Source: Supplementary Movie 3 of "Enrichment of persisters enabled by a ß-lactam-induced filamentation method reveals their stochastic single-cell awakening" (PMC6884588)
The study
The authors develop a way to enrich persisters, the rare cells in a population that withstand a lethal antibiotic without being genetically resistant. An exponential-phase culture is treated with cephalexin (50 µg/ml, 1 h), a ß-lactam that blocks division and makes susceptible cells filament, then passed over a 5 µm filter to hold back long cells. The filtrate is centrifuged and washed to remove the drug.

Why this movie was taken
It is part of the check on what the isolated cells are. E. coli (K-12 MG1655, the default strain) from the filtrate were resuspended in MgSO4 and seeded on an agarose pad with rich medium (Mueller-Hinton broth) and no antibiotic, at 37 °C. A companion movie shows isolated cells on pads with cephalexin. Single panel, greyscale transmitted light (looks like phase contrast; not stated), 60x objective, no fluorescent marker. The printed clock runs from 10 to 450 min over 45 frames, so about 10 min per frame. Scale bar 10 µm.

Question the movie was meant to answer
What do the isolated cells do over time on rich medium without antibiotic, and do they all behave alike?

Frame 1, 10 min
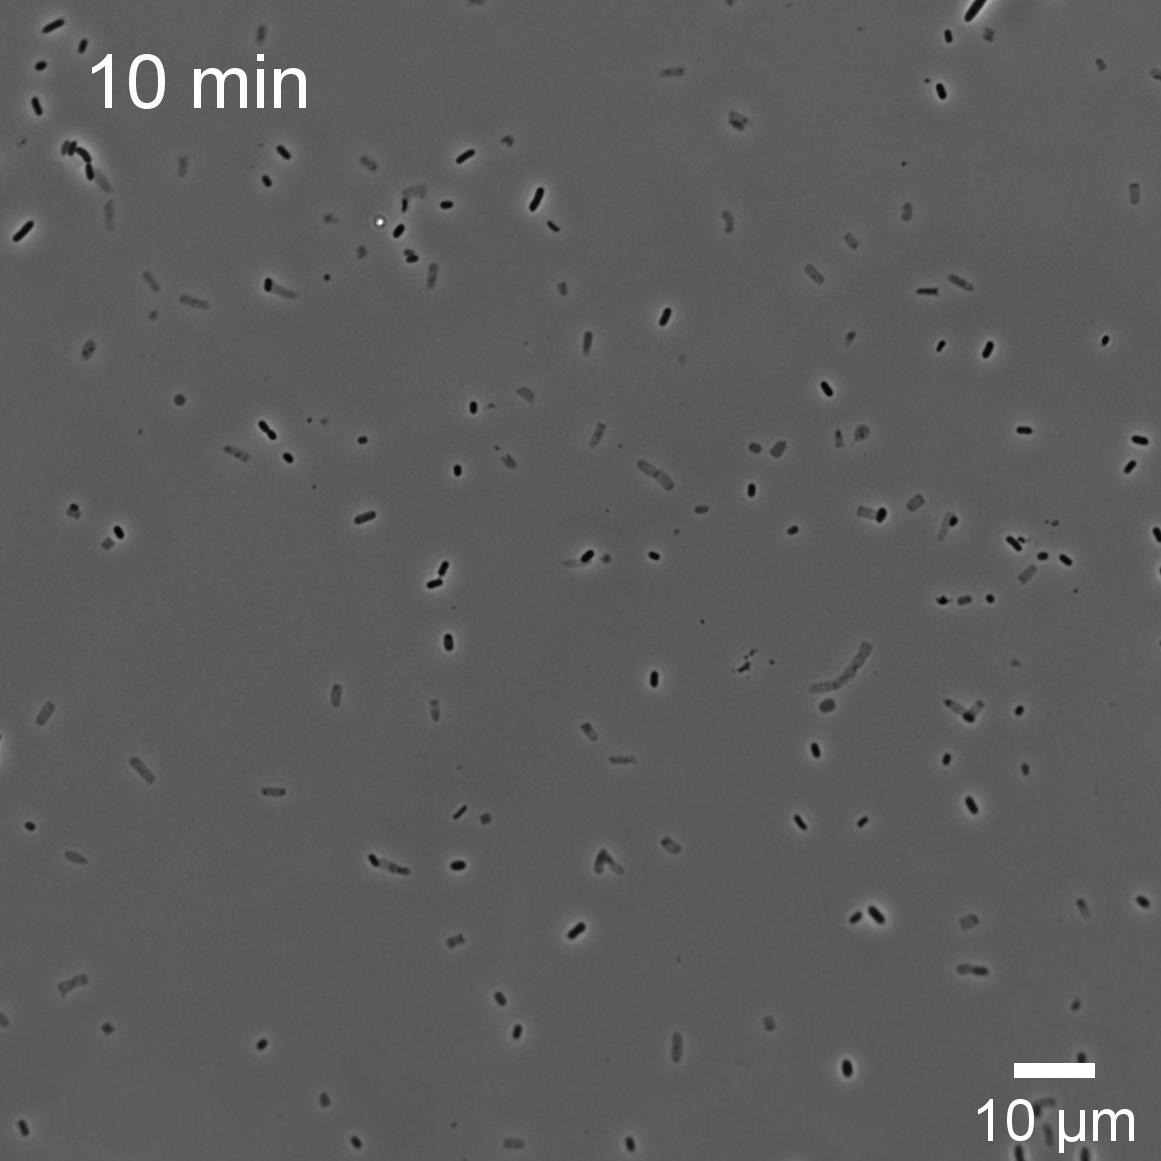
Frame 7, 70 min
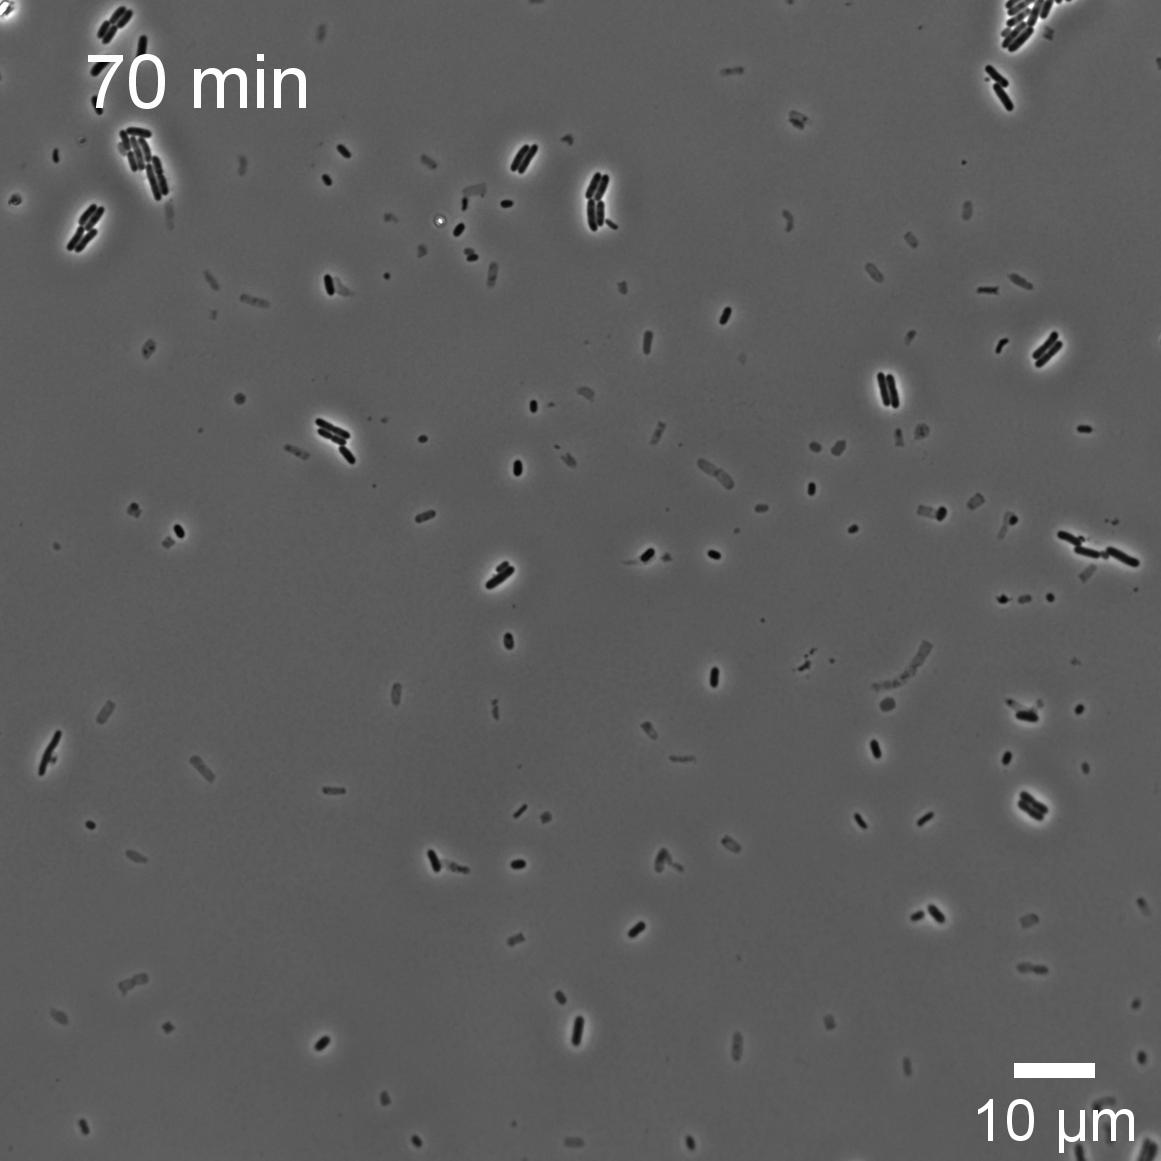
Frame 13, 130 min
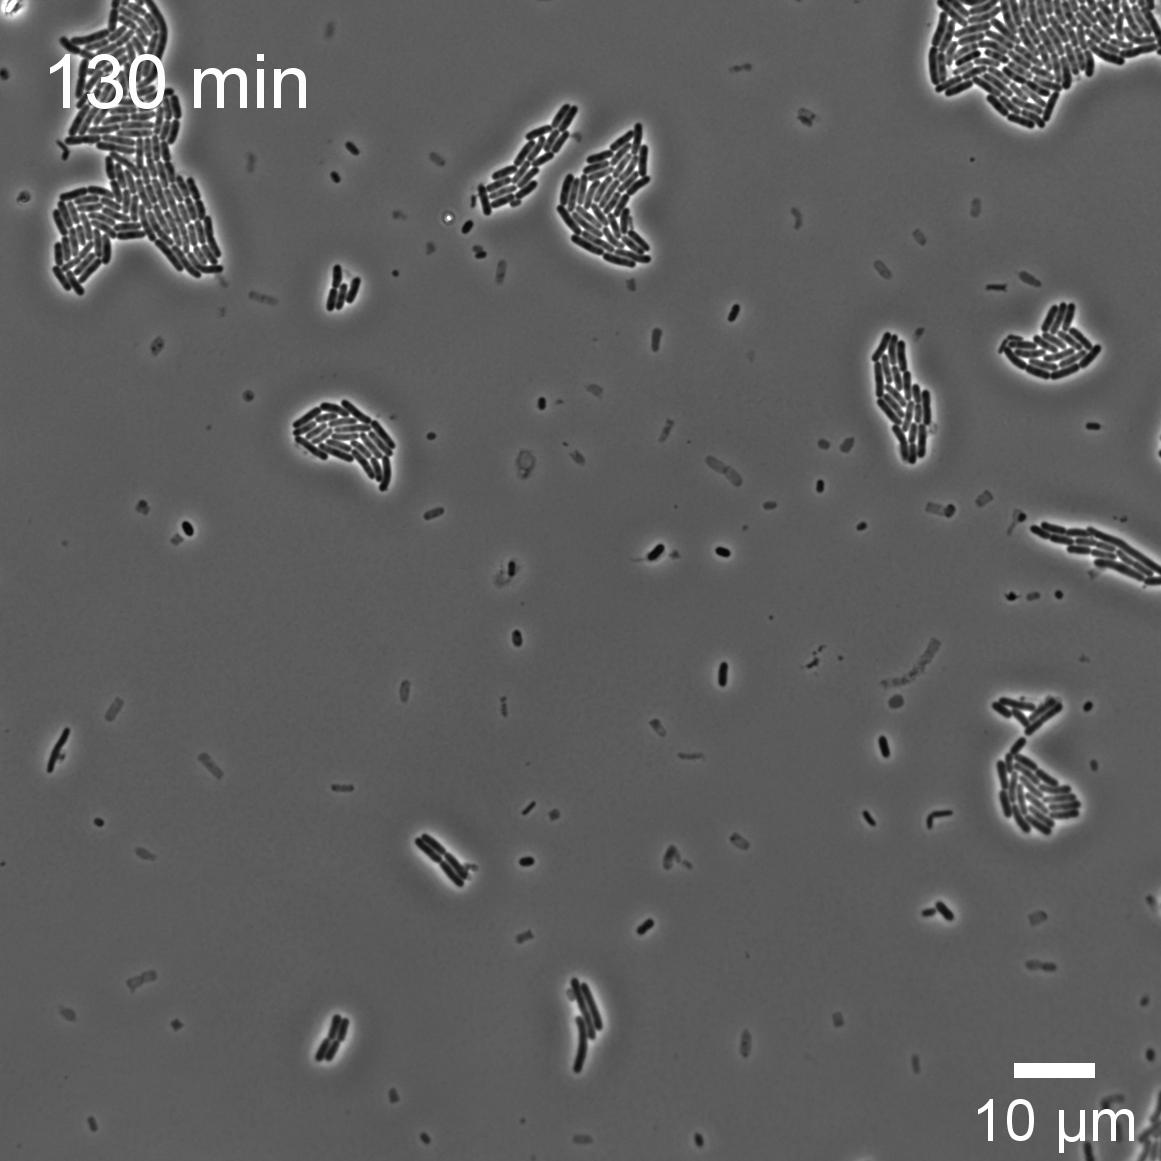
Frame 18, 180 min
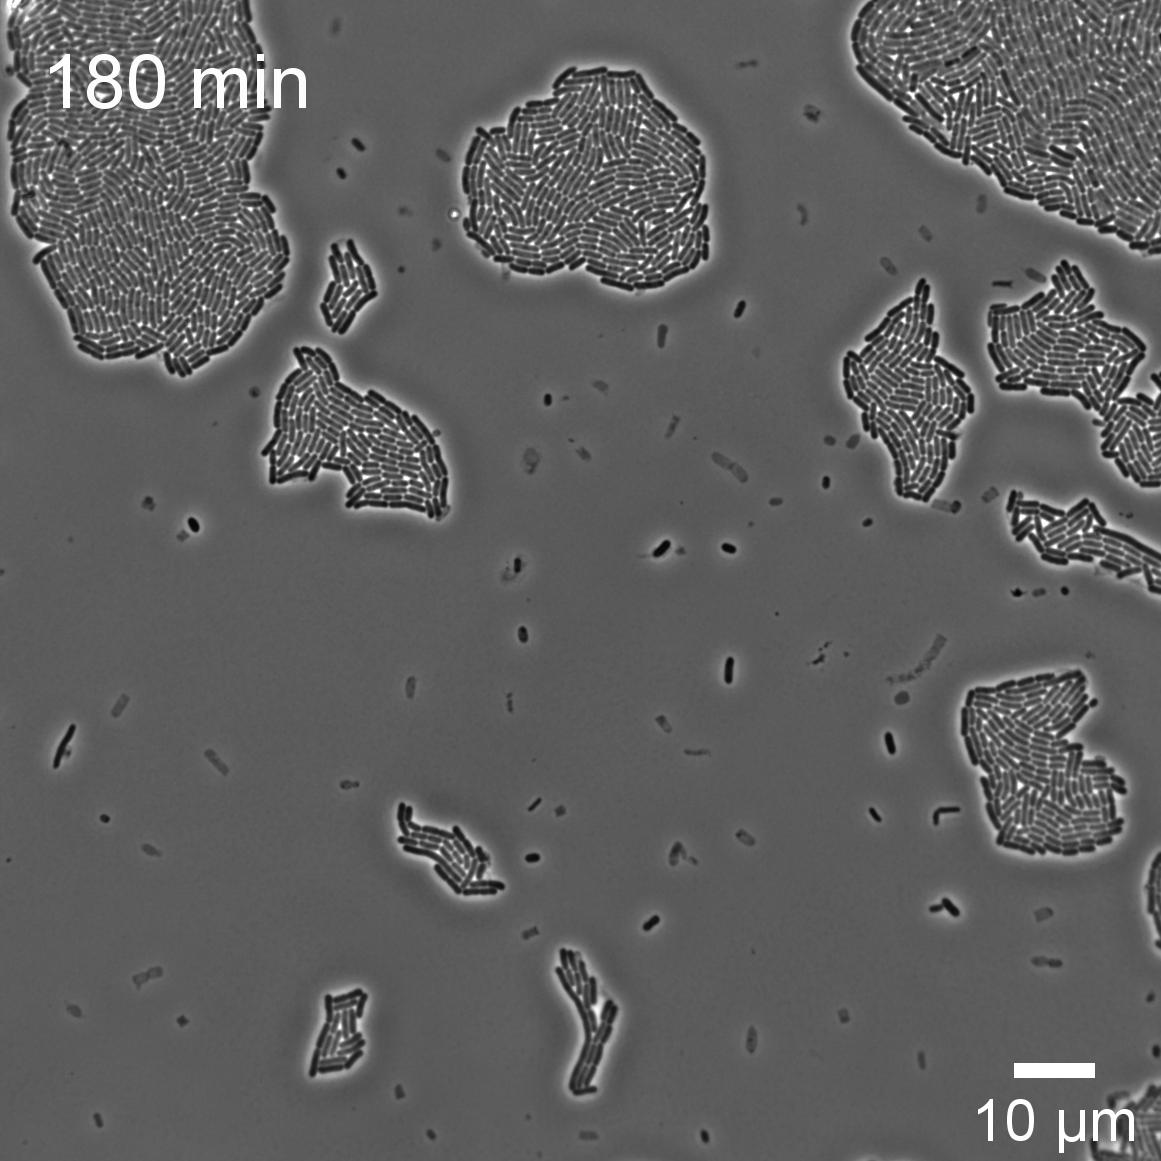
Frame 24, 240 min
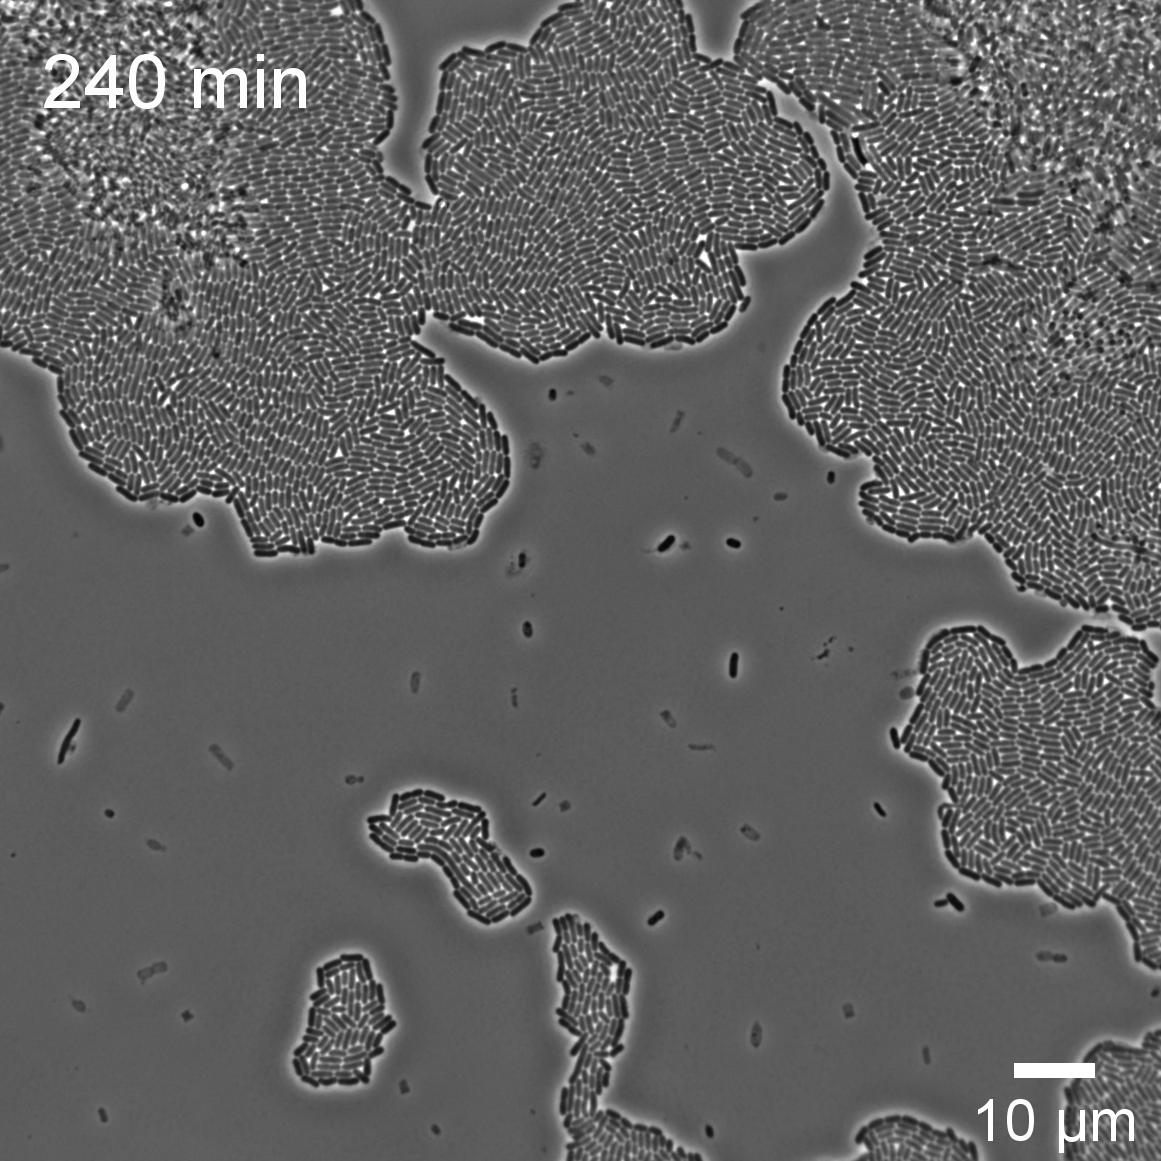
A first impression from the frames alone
Dense ends of ghosts have different fates: some found colonies, others stay small and lose density. Several pale, flat-toned envelopes end in a dark cap. At least one clear cap near the right side is strongly dense in the first hour and looks progressively paler by about 90–130 min, without elongating. Other dense compartments beside ghosts grow to four cells. Cephalexin blocks septum completion in growing cells, so a dense end implies a pre-existing septum, a resealed membrane or condensed residue (inference). The difference in fate might depend on whether the compartment inherited a chromosome or a fully sealed wall. That would be a route to survival separate from dormancy.

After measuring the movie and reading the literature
Cells touching dead shells have mixed fates
Of nine dark bacteria seen touching empty shells of dead bacteria, three founded colonies, one grew slowly, three did nothing and two lost density; the movie cannot show whether they were the surviving ends of those shells or neighbours lying on them.

The tests that would settle the cause, dyes for DNA and membrane and filming through drug and wash, cannot be run on these files. Origin and mechanism are therefore untested.

Seen: the filtrate holds dark cells and many pale, empty envelopes. Nine dark bodies, picked by eye in one field, touch an envelope. Three (C, D, G) found colonies, F lengthens slowly, three (B, E, K) do nothing before colonies cover them, and two (A, I) lose density. The first reader's fading cap, A, is real: its peak contrast goes 81 to 74 by 90 min, to 61 by 120 min, then plateaus near 59, while its envelope stays near 20 and five neighbours keep 87-97%. Focus or drift cannot do that to one body. A leak from a cell that never grew is the likely reading, inferred without a dye.

Why fates differ is open. Growth gives no sign of a special class: 4 of 9 attached and 26 of 58 other bodies reach 1.5x area by 140 min, with some merges among the 26. Adding cluster H and four pale non-growing caps makes it 5 of 14 against about 23 of 57. Only a large difference could have shown. Geometry is divided: A and D lie crosswise to their envelopes, at about 70 degrees, B at 25, G at 9; C grows along neither of its two. In Movie 1 the one case tracked, a ghost with an apparent dark end, was a second filament that slid alongside before the first lysed. So still frames can mislead, but that is one case.

Two measurements go against simple overlap. Contacts number 7-11 against 3.6-5.5 by chance, although the result moves with thresholds and the detector misses several contacts. And fading is commoner on shells: 2 of 5 attached non-growers fell below 0.80, against none of about 30 free static bodies. This was counted afterwards, and A had been chosen for fading. A free body in Movie 2 does fade, 38 to 26, on drug. Damaged cells sticking to debris, or badly sealed ends of shells, would both fit.

The paper reports that 30-40% divide within an hour and that many never do, not attached bodies or density loss. The nearest work opened, PMC10090945, describes dead, healthy, damaged and failed survivors of ampicillin, with sudden density shifts in failed cells. What is left as new is small: shell-attached bodies after cephalexin, and one clear density drop without prior growth.

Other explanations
Sister cell or end compartment behind a finished septum: about 30% as the main origin. For: contact excess, G coaxial, fading enriched on shells (a poorly sealed end would leak). Against: A and D crosswise, no growth difference, no history before frame 1.
Fate set by chromosome inheritance or sealing: untested; nothing here measures DNA or wall, under 10% for chromosome inheritance specifically.
Condensed residue: excluded for C, D, F, G, which grow; possible for I, E, K.
Sticking during the spin-downs: explains contact excess, but not extra fading unless damaged cells stick more (inference).
Focus or illumination for A: under 3%.

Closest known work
Nearest: PMC10090945 (Fang & Allison 2023, passages opened). After ampicillin, E. coli fall into dead, healthy, damaged and failed classes; damaged persisters divide into viable and defective daughters; failed persisters often lose membrane integrity, seen as a sudden density shift. Same: mixed fates after a beta-lactam, density loss, live cell beside a defective one. Left as new: the description of shell-attached bodies after cephalexin and filtration, and a density drop in a cell that never grew (1 clear case).
PMC3869158 (passages opened): osmotic shock gives phase-dark leakers and protein-depleted ghosts; much faster, channel mutants.
PMC7082316 (passages opened): cephalexin filaments lyse or divide into sisters after removal; no shell-attached survivors in the passages.
PMC10583663 (passages opened): nothing matching.
PMC5738893, PMC8372035: abstract openings only.

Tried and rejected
Fade flags by ratio: most were growing or overrun cells. Contact tests against random placement: 7 v 3.6, 7 v 4.7, 9 v 5.5, 11 v 4.5 (0 of 200 as high), 10 v 4.7 (p 0.03); an earlier roll test gave 7 v 4.0. The detector found only 6 or 5 of the nine bodies in a check and also counts debris contacts, so no setting is trusted. Angles obtained for A, B, D, G only; the script failed at F and never reached E. Movie 1 as support for septal compartments: rejected after tracking; a second case there was not resolved.

